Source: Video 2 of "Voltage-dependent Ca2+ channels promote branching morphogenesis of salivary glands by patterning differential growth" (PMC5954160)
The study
The authors culture mouse embryonic submandibular glands and a rat submandibular gland epithelial cell line (SMG-C6), and test what L-type voltage-dependent calcium channels and ERK signalling do in them, using inhibitors, immunostaining and live imaging.

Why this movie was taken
To monitor intracellular calcium and ERK in the same living SMG-C6 cells when the membrane is depolarised with KCl (50 mM in the paper). The cells express G-CaMP6s (calcium sensor, brighter when calcium rises) and ERK-dTomato (fluorescent ERK, showing where ERK is in the cell). Two panels show the same field by confocal microscopy: left in blue, right in grey. The panels are not named; left is probably G-CaMP6s and right ERK-dTomato, but this is unsure. The printed clock runs from 0 to 35 min; a "+KCl" label, absent at the start, is present in the last frame. Scale bar 20 µm.

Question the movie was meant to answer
Do the calcium signal and the amount or location of ERK in the cells change after KCl is added, and if so when and where?

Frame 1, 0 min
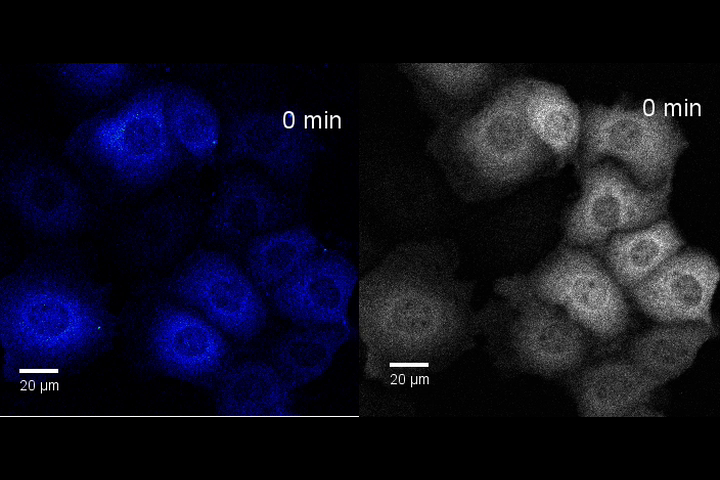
These rat submandibular epithelial cells sit in loose, flattened clusters, at rest before depolarisation. A resting cell keeps cytosolic calcium very low, and its negative membrane potential holds L-type channels mostly shut. Raising external potassium should depolarise the membrane and open those channels. In excitable cells, the calcium that enters can activate Ras, Raf and MEK, which phosphorylates ERK. Phosphorylated ERK is released from its cytoplasmic anchors, including MEK, and part of it enters the nucleus. The experiment asks whether salivary epithelium links these steps.

The presumed G-CaMP6s signal is low, strongest around the nucleus where the cell is thickest, with most nuclei darker, as expected for a sensor largely kept out of the nucleus. Brightness differs between neighbours. Sensor expression probably explains much of this, but one still frame cannot show whether a brighter cell is in the middle of a spontaneous calcium rise, so each cell must serve as its own baseline over time. The presumed ERK-dTomato fills the cytoplasm, and most nuclei are dimmer, with small darker spots that are probably nucleoli. ERK is therefore mainly cytoplasmic, consistent with low pathway activity, although the large, spread cell at the cluster's left edge and the central cell show little nuclear–cytoplasmic difference. Some cells carry one reporter strongly and the other weakly, so the two signals vary independently.

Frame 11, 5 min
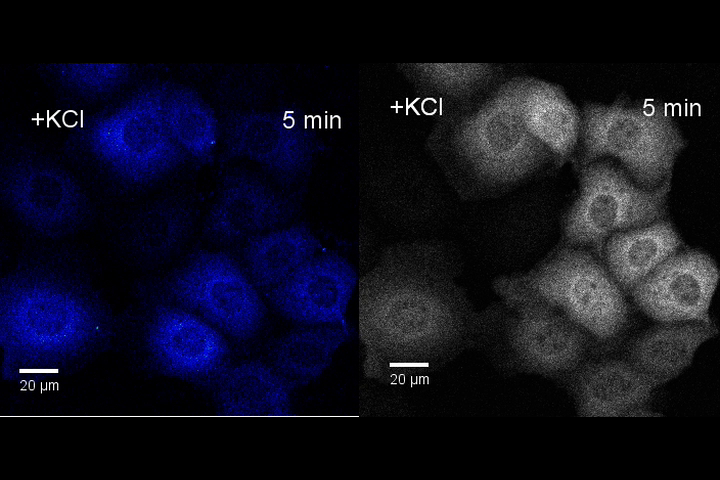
The cells stay mostly at rest through the baseline, but a few are spontaneously active before KCl is marked at 5 min. The right-hand cell raises its presumed G-CaMP6s signal by about a quarter around its nucleus at 2.5 to 3 min and returns to rest by 4 min, without its neighbours. The large upper cell starts high and drifts down by about a third over four minutes, probably the tail of an earlier rise. The clusters therefore make single-cell calcium events without depolarisation, which matters for judging any lone pulse later.

In the first frame marked with KCl, most cells stay at baseline, but the large upper cell, the dim cell to its left and the cell at the edge above it brighten together by about a fifth to a quarter. Potassium may be reaching that side first, although spontaneous activity cannot be excluded. L-type channels in excitable cells open within milliseconds, so the quiet cells have probably not yet met raised potassium.

ERK-dTomato stays mainly cytoplasmic. The ratio of nuclear to perinuclear signal changes by only a few percent in almost every cell, so there is no sign of nuclear entry before KCl.

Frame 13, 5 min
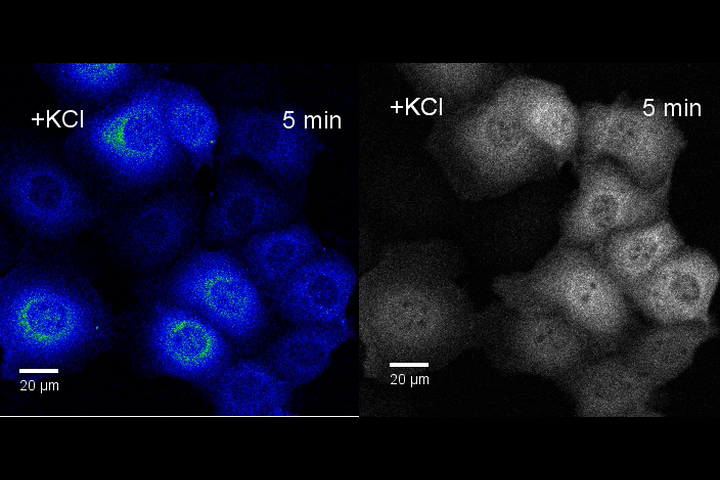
The cells now respond to depolarisation: cytosolic calcium rises in every cell in view within about 30 seconds, from roughly 1.3 times baseline in the right-hand cell to two or three times in most others. This is far beyond baseline activity and supports the left panel being G-CaMP6s. Onset in separated cells within one frame suggests entry through voltage-gated channels rather than a cell-to-cell wave, though L-type channels are not proven without a blocker. The signal peaks in perinuclear crescents, probably reflecting cell thickness and sensor density, perhaps with added release from the endoplasmic reticulum. Expressed against its own baseline, the right-hand cell is a truly weak responder, while several dim cells respond strongly.

ERK-dTomato loses nuclear–cytoplasmic contrast in all the cells that can be measured. The nuclear-to-perinuclear ratio steps up by about a tenth, most visibly in the central cell and its lower neighbour; the right-hand nucleus is still dim, but it shifts by the same proportion. This could be early nuclear entry. However, tagged ERK exchanged across the nuclear envelope with time constants of about three minutes or more in other cells (PMC2585810), and the G-CaMP6s nuclear shadow weakens in the same step. A shared change of cell shape or focus on adding KCl therefore probably contributes, so persistence matters.

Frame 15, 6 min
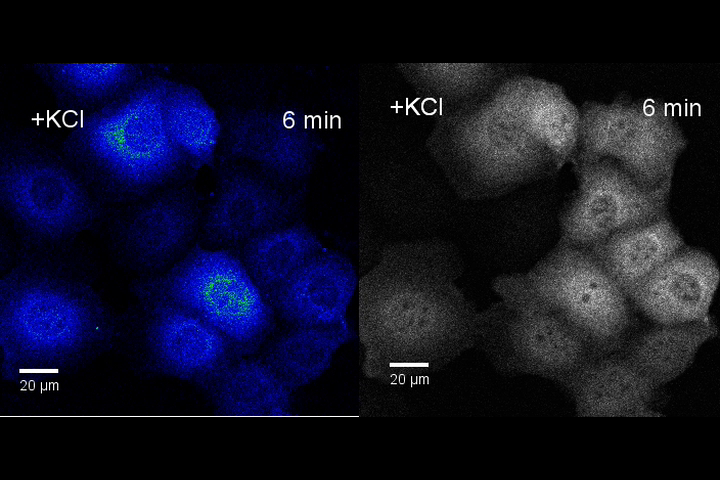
The cells' calcium responses now diverge although KCl is still present: the large, spread left cell and the lower cell of the central pair fall back to near baseline, losing most of their perinuclear crescents. Their neighbour, the central cell, rises a little further and stays at about twice its baseline. The large cell of the upper pair strengthens briefly, then eases, while its small partner stays high. Opposite changes in touching cells argue against focus or bleaching as the main cause, and show that the earlier synchrony applies to onset, not to time course.

If the membrane stays depolarised, the decline probably reflects inactivation of L-type channels, which in other cells is driven by calcium–calmodulin and voltage, while pumps export calcium or return it to the endoplasmic reticulum. The central cell may inactivate or clear more slowly, or add store release.

ERK-dTomato keeps its new distribution in every cell, and the nuclear-to-perinuclear ratio edges up a little further in most. The central cell and its lower neighbour shift alike despite opposite calcium trends, and the right-hand cell's nucleus, although still dim, also stays above its resting ratio. The nuclear change therefore outlasts the calcium peak and does not track calcium minute by minute.

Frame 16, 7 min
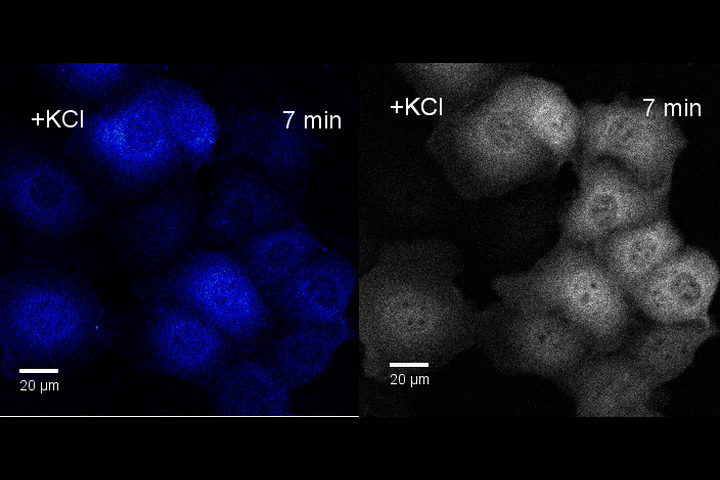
The calcium response now subsides across the cluster, with KCl still marked as present. The central cell, which was a late holdout, falls from about twice to one and a half times its baseline within about half a minute, and so do the two cells of the upper pair. The left cell and the central cell's lower neighbour do not merely return to rest: they drop to about four fifths of their own pre-KCl level, and the right-hand cell also slips slightly below its own. L-type channel inactivation together with pumping by the plasma membrane and endoplasmic reticulum calcium ATPases would explain a fall under lasting depolarisation, but this movie cannot separate them. An undershoot suggests that clearance has overtaken entry, perhaps because depolarisation also weakens the electrical force drawing calcium in through other routes. The central and upper cells are still above their own baselines, so their brightness includes residual calcium.

ERK-dTomato does not fall with calcium. The nuclear-to-perinuclear ratio is now about a sixth above rest on average and is raised in every measured cell, from about a tenth in the right-hand cell to nearly a third in the left cell. Persistence favours some real nuclear ERK, because kinase signalling can outlast a brief calcium pulse, but a lasting change in cell thickness or focus could still contribute.

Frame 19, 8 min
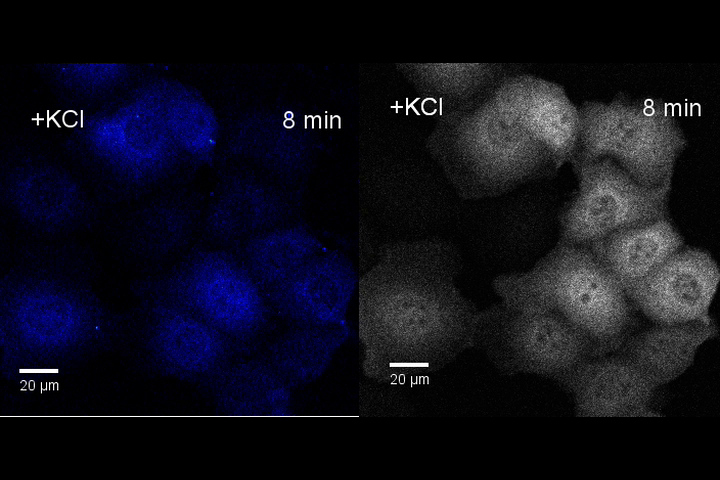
The cells continue to bring cytosolic calcium down while KCl stays marked, and most are now below the level they held before depolarisation. The left cell and the central cell's lower neighbour reach little more than half their baselines, while the large upper cell is just back to its own. The central cell runs out of step: its perinuclear signal brightens slightly, mostly on one side, while its neighbours fade, and then drops by 8 min. That small rebound is close to flicker, but it could reflect a brief reopening of channels or store release working against the pumps. The broad decline fits continued channel inactivation and calcium removal. Sensor bleaching is a poor explanation for a fall this fast, since the whole baseline recording cost only a few percent.

ERK-dTomato does not fade to match. Three minutes after KCl, nuclei remain brighter relative to the perinuclear cytoplasm in every measured cell, by about a tenth to nearly a third. The right-hand cell and the two cells above it still have dimmer nuclei, but these started from the lowest ratios and have moved in the same direction. The shift is therefore shared, and the cells differ mainly in where they began.

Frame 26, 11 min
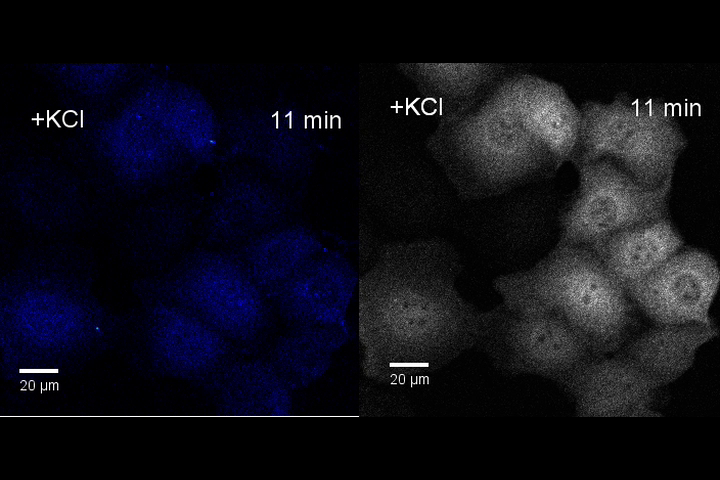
The cells now finish their calcium response in KCl and settle at a low, nearly steady level, about 0.4 to 0.8 of what each held before depolarisation. The large upper cell loses its one-sided perinuclear signal soon after 8 min, and the central cell fades with no second rebound. Little changes after about 10 min. The signal flattens while imaging continues, so bleaching alone cannot have produced the undershoot. Calcium below rest is possible, because most L-type channels would be inactivated and depolarisation reduces the force driving calcium in by other routes; a change in focus or cell thickness may add to it.

ERK-dTomato keeps redistributing as calcium settles: the nuclear-to-perinuclear ratio climbs gradually to about a quarter above rest on average and is raised in every measured cell. Nuclear entry over several minutes is plausible; in fibroblasts given PDGF, nuclear ERK peaked within about 10 min (PMC4023404). Yet the nucleus itself gains only a few percent in most cells, while the perinuclear cytoplasm loses about 10 to 20 percent. The G-CaMP6s nuclear shadow fades as well, so some of the change is probably not specific to ERK.

The cells also begin to pull apart: the gap between the left and central cells has widened by about a fifth since 7 min.

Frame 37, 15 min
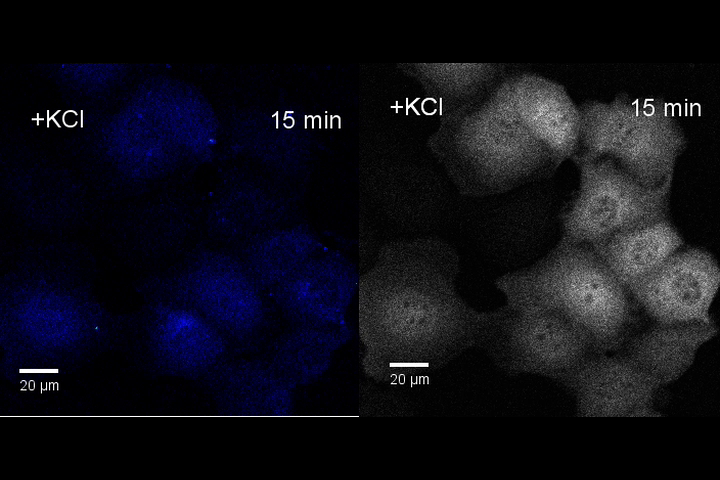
One cell, the central cell's lower neighbour, raises its calcium again on its own about nine minutes into KCl. It stays at the low plateau until about 13 min, brightens by 14 min, peaks near 15 min about a third above the plateau and is starting to ease. Even at its peak it stays below its own pre-KCl level. The rise is strongest on the side of its nucleus facing the central cell, yet the central cell stays low. This cell had settled but can still respond.

KCl reaches every cell, so a lone, late rise is unlikely to be fresh depolarisation by the bath. Probably this cell releases calcium from perinuclear endoplasmic reticulum, or some of its channels reopen. It may also be ordinary spontaneous activity, since the right-hand cell made a similar lone pulse before KCl. Its ERK-dTomato image hardly changes, which argues against a focus shift.

ERK does not follow this second rise: the cell's nuclear-to-perinuclear ratio stays where it was. Across the cluster that ratio has now levelled off at about a quarter above rest. The right-hand cell's nucleus is still dimmer than its cytoplasm, but less so than before KCl.

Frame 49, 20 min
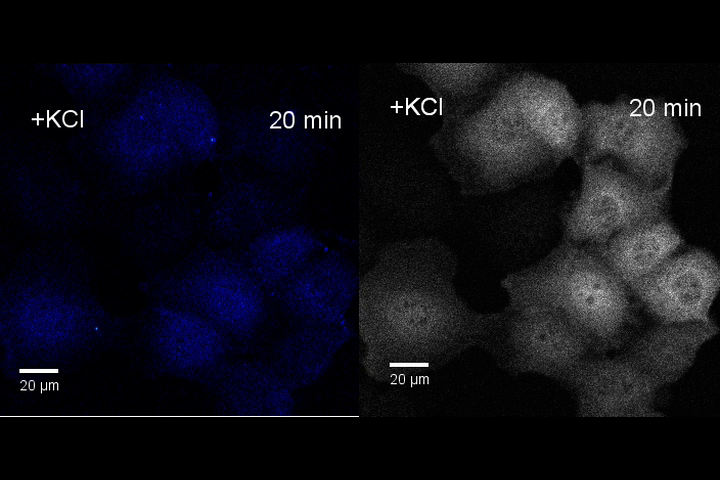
The central cell's lower neighbour ends its solitary calcium rise. Its perinuclear signal falls mostly by 16 to 17 min, then stays near its low plateau. Pumps can therefore still clear a fresh calcium load more than ten minutes into KCl, and a pulse of only a few minutes looks more like a brief store release or channel reopening than a renewed lasting influx. The rise does not spread to the central cell that it touches.

The cell between the central and right-hand cells brightens weakly at 17 min, close to flicker, and then clearly at 20 min, by about 40 percent for a single frame. Half a minute before that, the cell at the lower edge of the cluster also gives a one-frame rise of about a quarter. Elsewhere calcium stays low, without a second shared response.

ERK-dTomato holds its new distribution fifteen minutes after KCl: nuclear-to-perinuclear ratios stay above rest throughout the cluster, highest in the left and central cells and lowest in the right-hand cell. No calcium pulse has been followed by a further ERK shift in its own cell.

The gap between the left and central cells keeps widening steadily, now to nearly twice its size before KCl, so these cells are losing contact or drawing in their edges.

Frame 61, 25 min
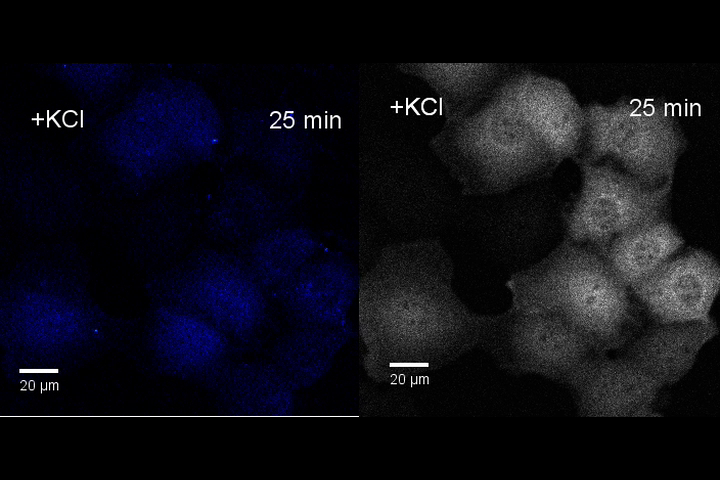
The cells hold calcium low in continuing KCl, but the cell between the central and right-hand cells pulses again. Its signal fades by 21 min, rises by about a third at 23 min and is low again from 24 min. With the rises at 17 and 20 min, this makes two clear pulses and one doubtful one, so repeated activity is more likely than flicker. At 23 min the right-hand cell, which touches it, also rises by about a fifth and stays up until after 24 min, and the central cell's lower neighbour brightens slightly in the same frame. A small rise shared by neighbours is therefore possible, through weak coupling or a common signal, although three small events could also coincide by chance. Intermittent endoplasmic reticulum release or channel opening could produce any of them.

ERK-dTomato does not follow these events. Twenty minutes after KCl, the nuclear-to-perinuclear ratio stays about a quarter above rest on average; the pulsing cell's nucleus nearly matches its cytoplasm, and the right-hand cell's is still dimmer. ERK phosphorylation itself cannot be seen here.

The gap between the left and central cells has now about doubled since KCl, and the tip of the central cell's left extension is drawing back.

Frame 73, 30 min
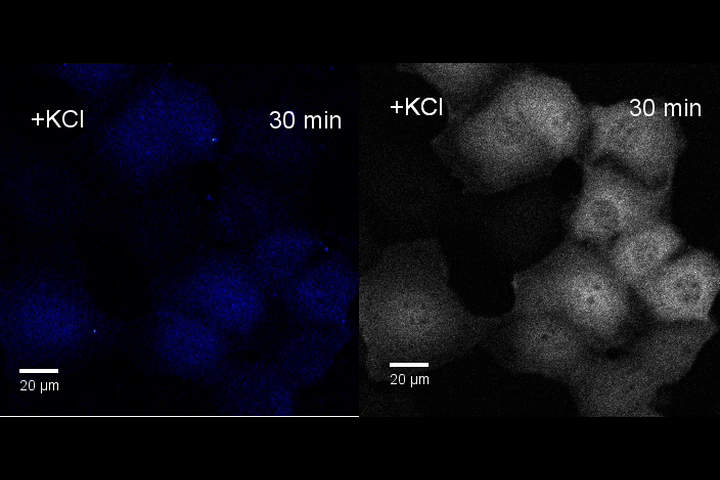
The cells keep calcium low through this stretch of KCl, and the small independent pulses become hard to find. The central cell's lower neighbour drops from its slight rise at 25 min to its low level by about 27 min and then varies only within flicker. The cell between the central and right-hand cells shows no clear pulse over five minutes, although it had pulsed at about three-minute spacing. A regular store-driven oscillator is therefore unlikely; irregular release or channel opening fits better. The shared baseline sinks only slowly now, so bleaching is slight, though it could still hide small events.

ERK-dTomato holds its redistributed pattern twenty-five minutes after KCl. Nuclear-to-perinuclear ratios stay raised throughout the cluster: the central cell and its lower neighbour have nuclei as bright as their cytoplasm or brighter, with dark probable nucleoli, while the right-hand cell keeps a dimmer nucleus inside a bright perinuclear ring. The shared shift has now long outlasted the calcium response. The differences between cells were already present at rest, so they probably reflect cell shape or expression.

The left and central cells draw further apart, and the central cell's left extension continues to retract along a smooth, concave edge.

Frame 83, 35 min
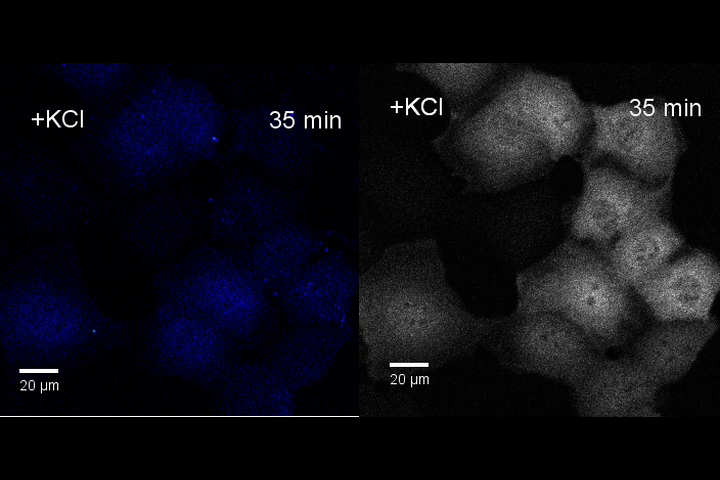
The cells end the recording at low calcium, below their pre-KCl level, but one is still excitable. At 31 min the large upper cell nearly doubles its G-CaMP6s signal in a single frame and is almost back to its plateau half a minute later, while its small partner does not respond. It is the largest of the late pulses. Some source of calcium, probably the endoplasmic reticulum or a brief channel opening, is therefore still usable after 26 minutes in KCl. Otherwise calcium changes no more than flicker, as expected if L-type channels stay largely inactivated while pumps offset any leak.

ERK-dTomato holds its pattern, with nuclear-to-perinuclear ratios still about a quarter above rest on average. Total ERK signal does not rise; it has fallen slowly by about a sixth over the movie, probably through bleaching. The gap between the left and central cells is now more than twice its original size.

Across the movie, depolarisation therefore gives a fast, shared calcium rise lasting a few minutes, then an undershoot with scattered pulses. Nuclear ERK rises relative to cytoplasm in every measured cell and stays up, but G-CaMP6s loses its nuclear shadow too, so true ERK entry is likely only in part. ERK could also be phosphorylated without visibly moving, which this reporter would miss.

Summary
Salivary epithelial cells keep cytosolic calcium low at rest, and most ERK lies outside the nucleus (0 min). A few are spontaneously active: the right-hand cell pulses at about 3 min. KCl is marked at 5 min; some upper cells may respond first, and within 30 seconds every cell raises calcium, from 1.3 to about 3 times baseline, as expected if depolarisation opens voltage-gated channels. By 6 min the cells diverge: the central and upper cells stay high while others fall. By 8 to 9 min most are below their own baseline, and by 11 min they settle at about 0.4 to 0.8 of it despite continuing KCl. Late pulses follow: the central cell's lower neighbour at about 15 min, the cell between the central and right-hand cells at 20 and 23 min, and the large upper cell, briefly but strongly, at 31 min. ERK-dTomato shifts toward nuclei relative to cytoplasm in all eleven measured cells from the first frame of the calcium rise, reaches about a quarter above rest by 11 min and stays there.

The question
Calcium clearly changes: it rises in all cells at 5 to 6 min, is strongest around the nucleus, and falls below baseline by 11 min. ERK location also changes in all measured cells: the nuclear-to-perinuclear ratio steps up by about a tenth within 30 seconds, climbs for several minutes and persists to 35 min. The gradual part fits nuclear entry; nuclear ERK peaked within about 10 min in fibroblasts given PDGF (PMC4023404). But the nucleus itself gains only a few percent while perinuclear cytoplasm loses 10 to 20 percent, and G-CaMP6s loses its nuclear shadow at the same time, so a focus, cell-shape or nuclear-permeability change could explain much of it. ERK amount does not rise; the signal falls slowly by about a sixth. Without a blocker, a vehicle control or a phospho-ERK readout, L-type channels and ERK activation remain unproven.

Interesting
First, gaps widen between cells after KCl. The gap between the left and central cells is stable before KCl, then grows steadily from roughly 500 to 1350 µm² by 34 min, and the central cell's left extension retracts about 10 µm, mostly after 15 min. The small hole beside the upper pair exists from the start and about doubles. Contractility or, if KCl was simply added, hypertonic shrinkage could cause this. Equal-osmolarity sodium or mannitol controls and a myosin inhibitor would test it.

Second, G-CaMP6s ends well below its starting level. Bleaching is unlikely to explain most of this: the fall takes about five minutes, then nearly stops while imaging continues. Calcium below rest, from less driving force for entry and active pumping, is possible, as is a focus or thickness change. Imaging without KCl and a final ionophore calibration would distinguish them.

Third, late calcium pulses mostly stay within single cells, even where neighbours touch, although two touching cells rose together at 23 min. They could be store release with weak coupling. The right-hand cell's pulse before KCl means that they need not be caused by KCl. I am fairly sure of the 15, 20, 23 and 31 min pulses, less of the smaller ones. Faster imaging with nifedipine, thapsigargin or calcium-free medium would separate the sources.

